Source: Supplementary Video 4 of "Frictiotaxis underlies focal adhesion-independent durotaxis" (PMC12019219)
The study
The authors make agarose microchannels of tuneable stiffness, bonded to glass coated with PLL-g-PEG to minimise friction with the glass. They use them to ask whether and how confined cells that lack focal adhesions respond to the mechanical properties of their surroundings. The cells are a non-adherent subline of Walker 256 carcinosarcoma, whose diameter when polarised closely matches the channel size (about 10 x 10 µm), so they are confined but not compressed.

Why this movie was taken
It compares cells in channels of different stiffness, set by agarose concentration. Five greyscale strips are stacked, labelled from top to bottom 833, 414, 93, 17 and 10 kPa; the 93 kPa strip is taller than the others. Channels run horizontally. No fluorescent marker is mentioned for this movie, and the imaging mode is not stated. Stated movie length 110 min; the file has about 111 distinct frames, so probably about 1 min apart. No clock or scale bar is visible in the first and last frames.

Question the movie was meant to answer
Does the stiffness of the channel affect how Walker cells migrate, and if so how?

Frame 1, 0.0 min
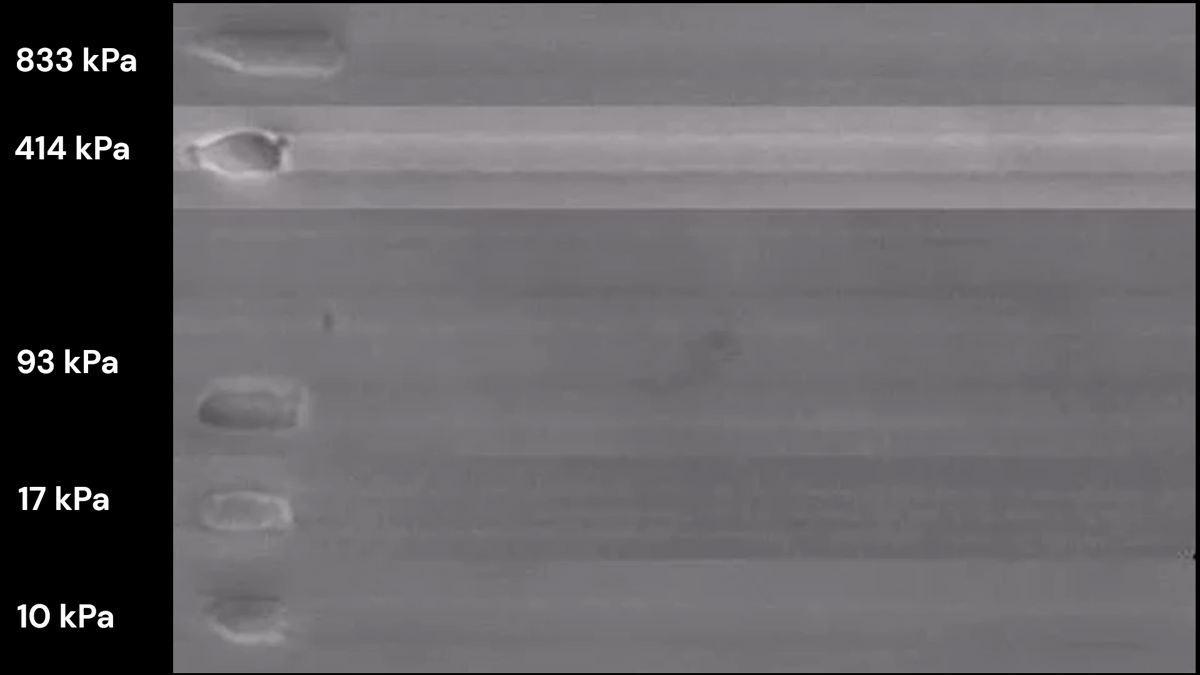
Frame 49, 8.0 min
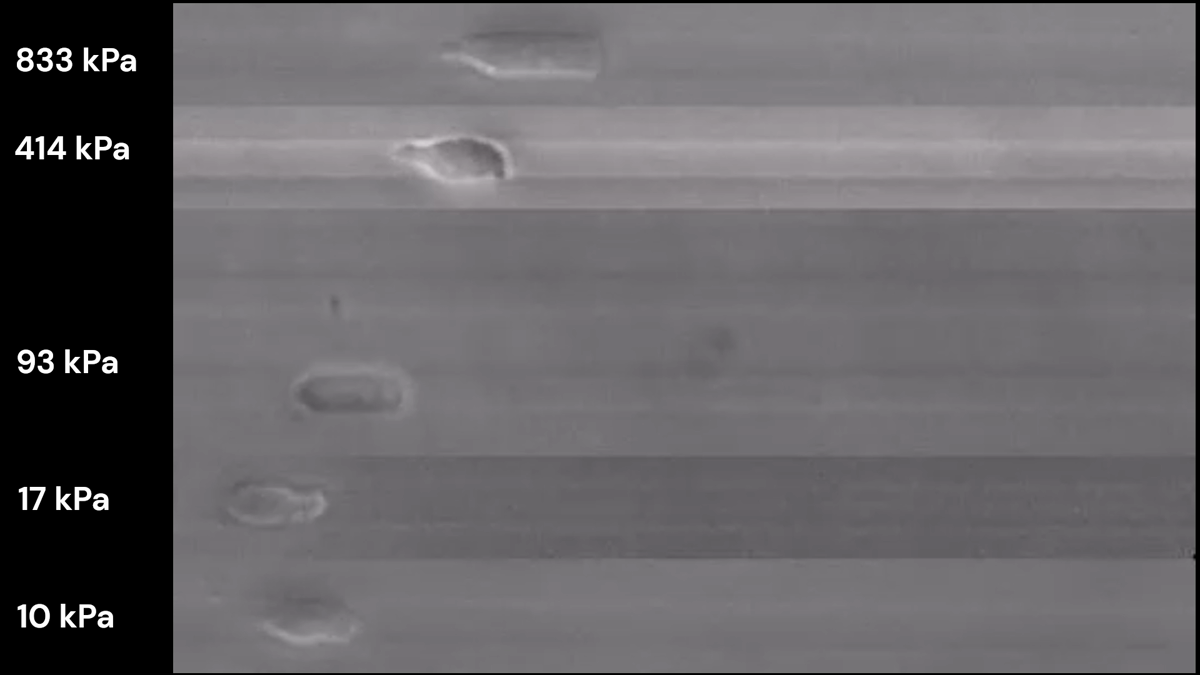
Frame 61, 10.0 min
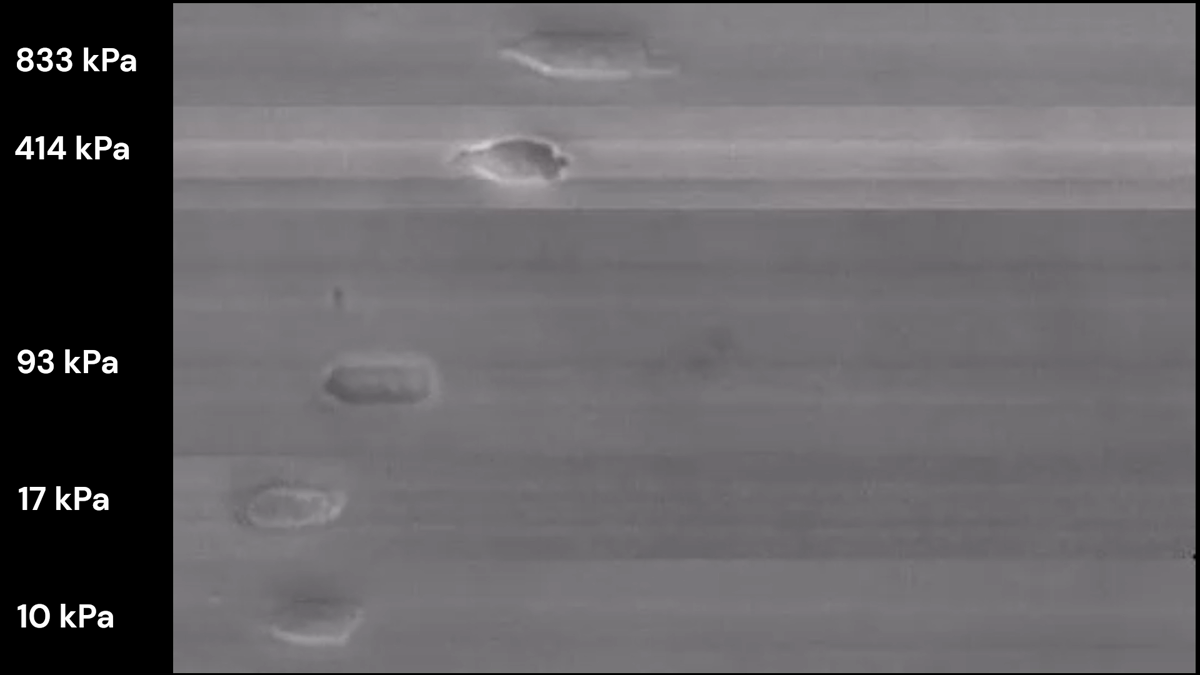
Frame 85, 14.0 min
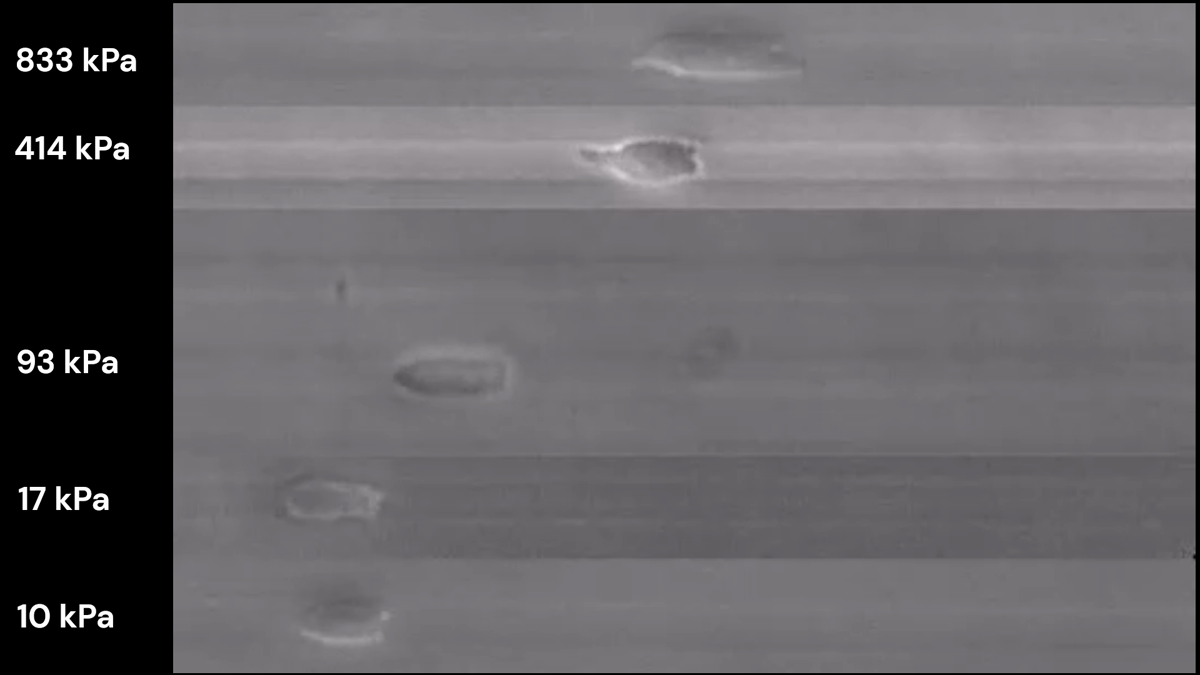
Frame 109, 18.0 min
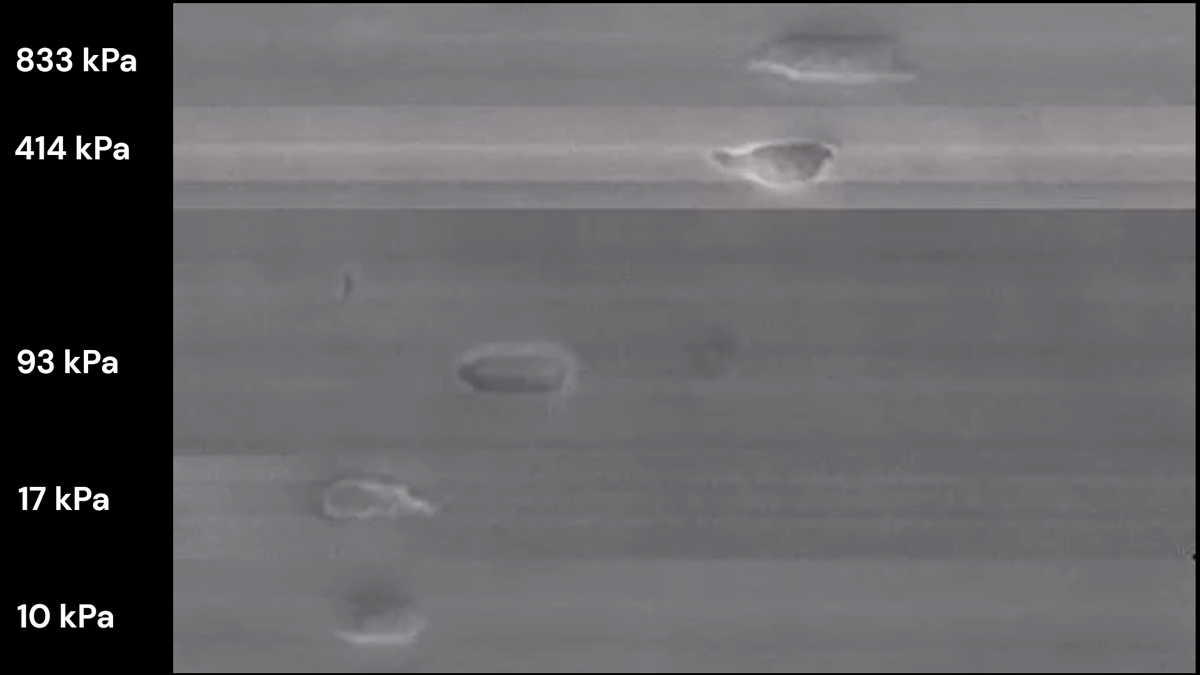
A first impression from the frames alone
The 93 kPa cell speeds up by roughly half while its rear sharpens and its body lengthens. Seen: the cell begins as a nearly symmetric capsule, shows a tapered rear by about 14 min and a clearly pointed rear by 34-50 min, and lengthens by about a sixth. By my reading of the sheets its pace rises over the same period, from about one body length in the first 8-9 min to about one every 6 min after 25 min. The 833 and 414 kPa cells were already tapered at the start. Inference: part of the early speed ranking may reflect how far each cell had polarised when recording began, with rear taper reading out myosin-driven rear contraction. Stiffness could act on the rate or degree of polarisation and not only on traction.

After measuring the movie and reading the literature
One confined cell sharpens, lengthens and speeds up
One cancer cell crawling without sticking in a gel tunnel became longer, more pointed at the back and about 70% faster over 25 minutes, but the changes follow each other only as slow trends, so the film cannot show that shape and speed are linked.

The test this finding most needs came out against it. The 93 kPa cell does sharpen, lengthen and speed up, but within it shape and speed are tied only by a shared slow trend. In 16 three-minute blocks the sharper tip goes with higher speed (r=-0.78); after quadratic detrending the sign reverses, and block-to-block changes show nothing (rho -0.07).

What is seen, in one of one cells at this stiffness: a square-ended capsule narrows at its rear to a wedge, lengthens by 15%, and goes from 11.6 to about 20 px/min, roughly 3.4 to 5.9 um/min by an inferred scale, before slowing a little. Drift is near 1 px/min and was subtracted; front and rear agree and edges do not steadily blur. Speed, length and tip cross half-change at 12-13 min, so none can be said to lead.

Other cells give mixed evidence. Blunter rear goes with slower motion in sign in five of five tracks, significantly in two, and in one after detrending. The 833 kPa cell loses its thin tail when it reverses yet slows only from 30.5 to 26.0 px/min. Length runs opposite to speed in three of the four other tracks. The cell in Video 8 shortens as it slows and sharpens as it speeds up in reverse, but these too are slow trends that vanish or reverse after detrending. In the many-cell film the within-cell link is weak (n=15, P=0.17).

The likeliest account, at a little under half, is that this cell slowly strengthened its polarity, with shape and speed as joint outputs. The paper shows myosin in tapered rears and a speed-gradient relation in one reversing cell. Local channel friction or coincident trends remain open, since one cell crosses this channel. Myosin action in this unlabelled cell, and any effect of stiffness on polarisation, are untested. The stiffness ranking rests on 25 cells per condition, not on these films.

A caution for viewers: the 93 kPa cell sits at the top of the published points and the first 414 kPa cell near the group's one outlier, and the supplementary kymographs crop out the 833 kPa reversal.

The nearest opened works are the source paper and the zebrafish stable-bleb study. In confined Dictyostelium, cells lengthen while slowing. What is new is a single-cell time course of a known kind.

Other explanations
(1) Local friction, width or cleanliness of the 93 kPa channel at about 30-100 um (25%). For: one cell only; friction rises with stiffness on agarose in Fig 7a, so friction matters here. Against: in the 414 kPa strip two cells on the same path have different speeds (29-33 vs 23 falling to 14 px/min), which speaks against position there only. Not excluded at 93 kPa.
(2) Unrelated slow trends, or settling after recording start, that coincide (22%). For: the link vanishes after detrending; second 414 kPa cell slows steadily, so trends occur either way; 10 kPa cell varies 5.4-13 px/min without a trend. Against: all three half-changes fall within a minute of each other.
(3) Drift or focus (4%). Against: drift is linear and near 1 px/min against a rise of 8; front and rear agree.
(4) Taper itself sets speed, or carries the stiffness effect (4%). Against: 833 kPa reversal and detrended results.

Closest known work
Nearest: PMC12019219 (opened, source). Same: within one reversing Walker cell, stronger actomyosin gradient goes with higher speed. Differs: fluorescence, not outline; no gradual rise without reversal. Left as new: only a measured slow rise of speed, length and rear sharpness in one uniform-stiffness cell.
PMC4328143 (opened): zebrafish stable-bleb cells; contractility fluctuations trigger a switch to pear-shaped, polarised, fast cells, with feedback between flow and contractility gradient. Same: tapered polarised shape with fast motion. Differs: a switch, embryonic cells, no channel.
PMC7849737 (opened at passages): Dictyostelium in channels tend to keep constant speed; speed scales linearly with length of the actin-rich front (31 cells); cells lengthen as they decelerate in narrowing channels, the opposite of this cell.
PMC11068741 (abstract only): monocytes in channels; movement correlates with myosin contraction at the rear.

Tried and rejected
Early taper metrics (halo-to-bottom width, dark mask) were noisy from shadow merging and dust at about 27-36 min; with the noisy mask, detrended tip-speed rho was +0.42, the wrong sign, and detrended length-speed rho 0.38, both from overlapping windows. Lagged correlation changed sign with lag: no usable order. Across-minute rho values of -0.66 and -0.87 share trends and are not used as tests. My first report said the second 414 kPa cell kept a constant rear: too strong, since its rear height does rise as it slows (rho -0.59, P=0.02), though not after detrending. It also said Video 8 repeats the coupling: withdrawn beyond slow trends. First Video 2 run ran out of memory. 17 kPa lengths unreliable because of a broken blebby outline.

